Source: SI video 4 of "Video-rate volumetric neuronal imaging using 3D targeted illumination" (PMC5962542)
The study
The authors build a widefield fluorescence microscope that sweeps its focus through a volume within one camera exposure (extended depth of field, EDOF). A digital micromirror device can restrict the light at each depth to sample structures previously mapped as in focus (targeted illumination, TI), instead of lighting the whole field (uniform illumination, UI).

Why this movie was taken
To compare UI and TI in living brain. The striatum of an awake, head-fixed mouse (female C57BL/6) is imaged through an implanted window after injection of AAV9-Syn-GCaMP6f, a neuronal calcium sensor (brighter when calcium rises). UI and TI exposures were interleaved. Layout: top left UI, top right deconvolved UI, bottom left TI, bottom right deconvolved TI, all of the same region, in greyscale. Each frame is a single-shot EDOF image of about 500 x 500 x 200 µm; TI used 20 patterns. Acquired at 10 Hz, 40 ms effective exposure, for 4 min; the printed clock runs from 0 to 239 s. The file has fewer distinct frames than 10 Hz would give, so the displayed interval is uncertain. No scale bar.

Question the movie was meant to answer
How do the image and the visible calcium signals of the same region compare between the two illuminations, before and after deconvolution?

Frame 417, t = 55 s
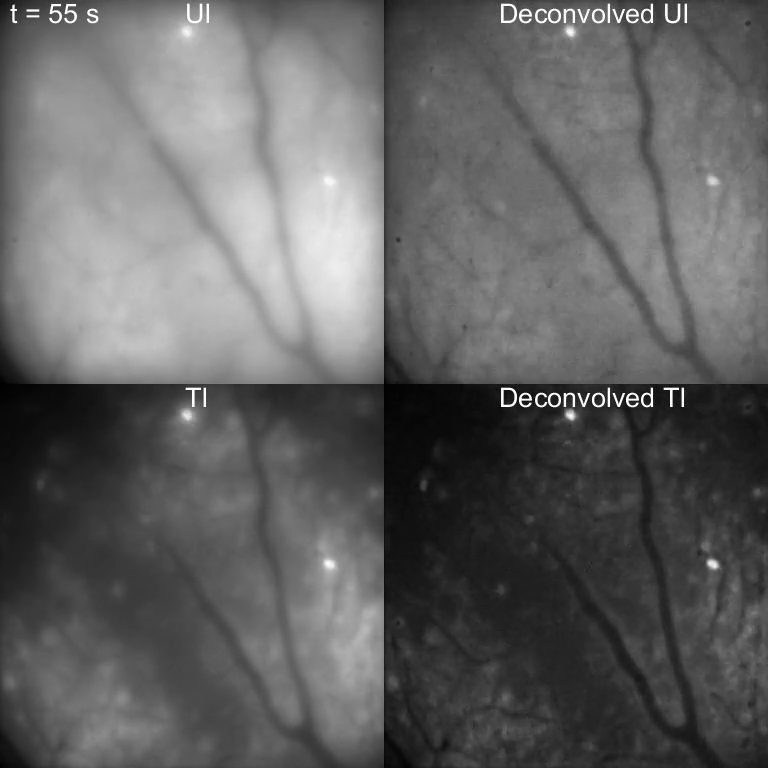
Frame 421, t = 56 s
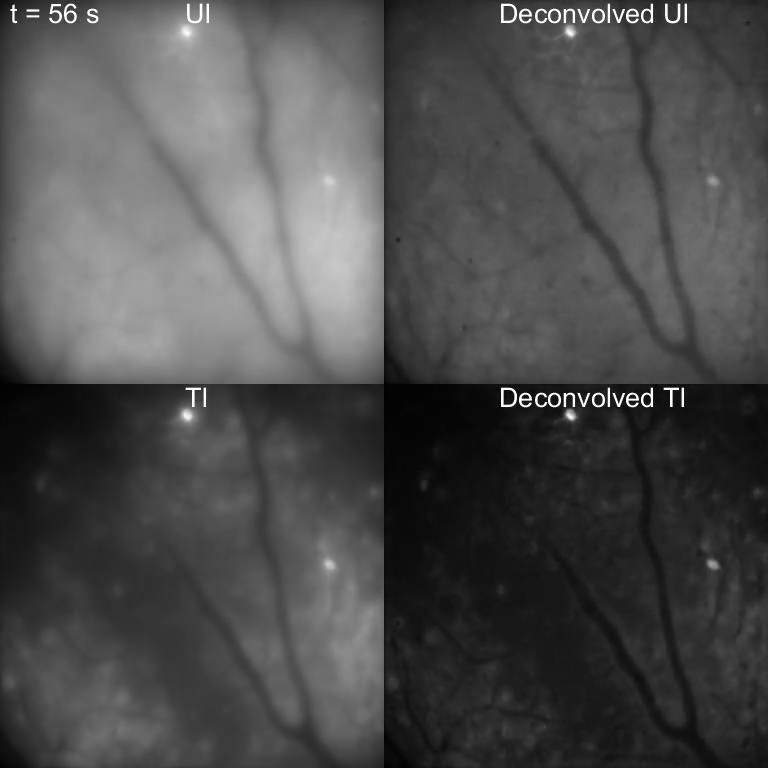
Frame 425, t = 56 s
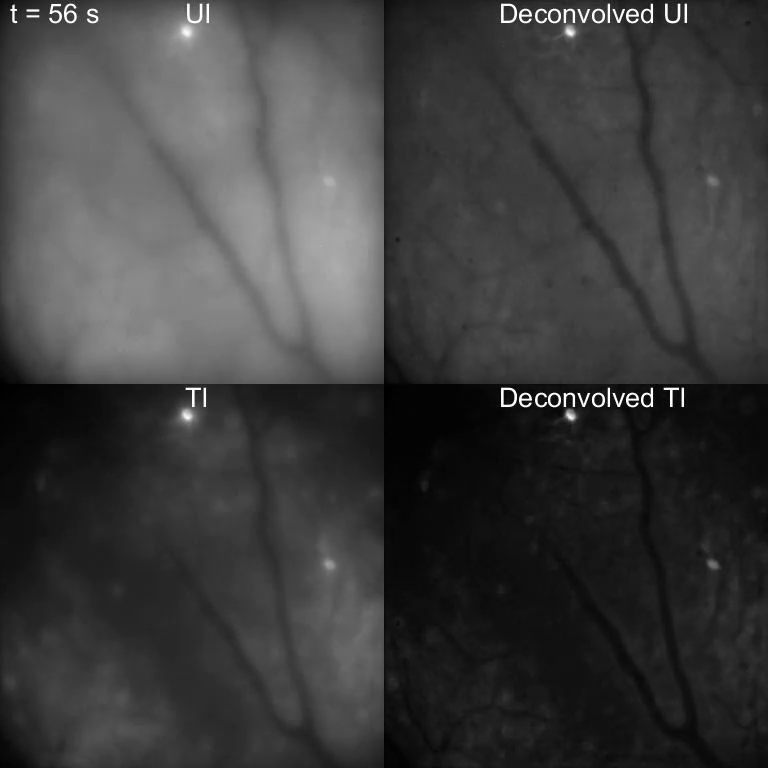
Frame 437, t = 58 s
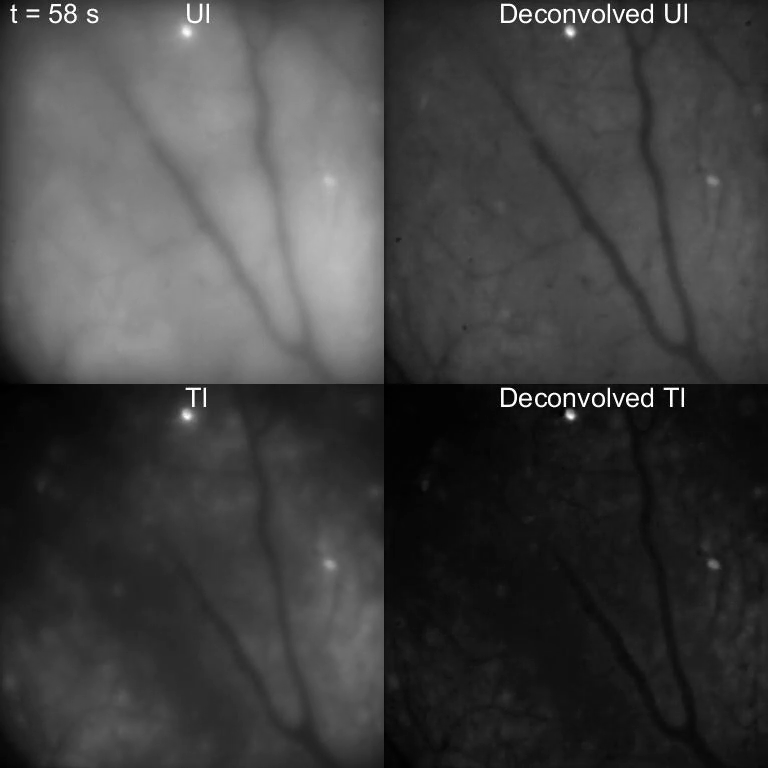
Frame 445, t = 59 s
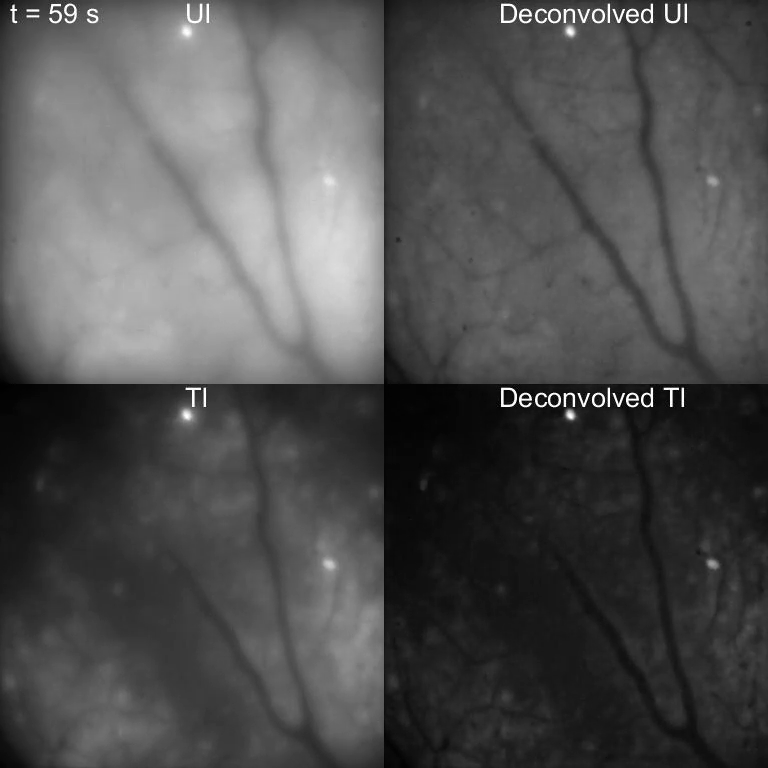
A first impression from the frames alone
One neuron carries a roughly 12 s calcium event while the other active cells fire transients of about a second. Seen: the soma brightens from about 55.3 s, peaks near 57 s, loses half its rise by about 59.5 s and nears baseline by 67 s under both illuminations. Other somata mostly lose half their signal within about a second. Known: GCaMP6f fades within about a second of brief firing. Inference: a sustained spike train, a plateau depolarisation, a different cell type, or slowed calcium clearance in a stressed cell. Full recovery argues against a dying cell. Rescaling of the display to this soma distorts its raw time course, so the estimate relies on undoing that scaling.

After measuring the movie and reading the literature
Brief burst, slow calcium recovery in one neuron
In one event, a striatal neuron's cell body stays bright for about 10 seconds while thin processes around it light up for only about 2 to 3 seconds, so the long glow is more likely slow calcium recovery in the cell body after a short burst than 10 seconds of activity.

This is one event in one cell, with no electrical recording and no type marker, and the key comparison could not be repeated elsewhere. Within those limits it is real. A striatal neuron near the top of the field gives the largest calcium signal of the movie. Because each panel is rescaled to its brightest pixel, the raw frames distort its course. With the scaling undone, 4 of 4 views agree: onset near 55.3 s, peak near 57 s, width at half height 3.2-4.0 s, then an almost exponential fall with a time constant near 3.6 s, reaching 10% at about 65 s. The tissue did not move. All 180 other events at 63 sites are shorter, with median width about 0.54 s and maximum 1.6 s, in line with AAV-GCaMP6f in cortex.

A long spike train fits less well. Processes around the soma brighten with it, peak slightly earlier and are near baseline by about 59 s in the deconvolved views, while the soma is still at about half its peak. The result survives without background subtraction. The raw views agree but less sharply: at 58.4 s they keep 0.20-0.24 of the process peak, against 0.57-0.67 for the soma. If the processes are this cell's own, the drive lasted about two seconds and the rest is slow somatic recovery. Ownership is inferred. The pooled process signal is silent at other times in 3 of 4 views, but one UI sample is not, and only 3 of 20 other large events show processes at all, so recruited neuropil remains possible.

Such behaviour has precedent. Striatal cholinergic interneurons in vivo show somatic decay of 4.35 s and neuropil decay of 2.32 s, with neuropil leading, ascribed to surface-to-volume ratio. That study used slower GCaMP6s. Interneuron identity, indicator buffering, calcium in the nucleus or store release, known from slices, could each explain the slow soma; the movie tests none of them.

Slow decay is not unique to this cell. In a second region of the same mouse 7 of 7 transients chosen as slow-looking decay with time constants of 1.5-7.8 s, and the authors plot such traces in Fig 6d. They also plot this very event in Fig 5e,f and Supplementary Fig 7 without comment. What is left as new is the brief process signal beside one slow soma, a single case of a known principle. Type-specific labelling with joint soma-dendrite and spike recording would test it.

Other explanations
1. Processes are other cells or neuropil recruited with the event (15%). For: only 3 of 20 other large events show processes. Against: pooled signal silent at other times in 3 of 4 views. If true, the duration of this soma's own drive is unknown. 2. Firing sustained for about 10 s (12%). For: long somatic signal; raw views keep 0.20-0.24 of process signal at 58.4 s. Against: no plateau, processes near baseline by about 60 s, smooth exponential soma decay. Firing that fails to invade processes is not excluded. 3. Store release as in slow striatal oscillations (10%). For: known in slices (PMC3893197, median 18 s). Against: abrupt joint onset with no visible wave at 0.4 s. Release after a burst is not excluded. 4. Indicator-buffered, nucleus-filled or stressed cell: a possible cause within the main reading, not separable. For: AAV delivery; core peaks up to 0.4 s after the 4-6 px shell. Against: baseline recovers; rim almost as slow as core (half-fall 59.2 against 59.6 s); nucleus not resolved. 5. Rescaling, saturation or motion (under 3%): excluded above.

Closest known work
Nearest: PMC6338468 (opened): striatal cholinergic interneurons, GCaMP6s, freely moving mice; somatic decay median 4.35 s, neuropil 2.32 s, neuropil leads. Same: slow soma, faster earlier processes, striatum in vivo. Differs: GCaMP6s, one identified type, pooled neuropil. Left as new: one event with GCaMP6f in an unidentified cell, with the split seen around a single soma. PMC4177405 (opened): AAV-GCaMP6f cortical half-decay 350 +- 300 ms, like the other cells here, not this soma. PMC3893197 (opened) and PMC6927941 (opened): slow store-driven striatal events in slices, up to 200-300 s. PMC11452489 (opened): plateaus give large calcium transients in cultured neurons, much shorter. PMC6428725 (opened): large events invade proximal dendrites in hippocampal interneurons; decay comparison not found in the passages read.

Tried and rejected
Per-frame display scaling as the cause. Duplicate frames (none among kept frames). Motion. Indicator saturation. Background subtraction as the cause of fast process decay (unsubtracted traces agree). The first survey's longest 'other' events at 56-57 s lay mostly in this cell's territory and were removed. Soma size as a type clue: 55 px against a median of 75, uninformative through blur and the label. Soma-process split in SI video 6: process pixels never exceed control maxima in 7 transients, so no result. Uniqueness of slow decay: rejected by SI video 6; step-like traces there may be motion or focus drift.

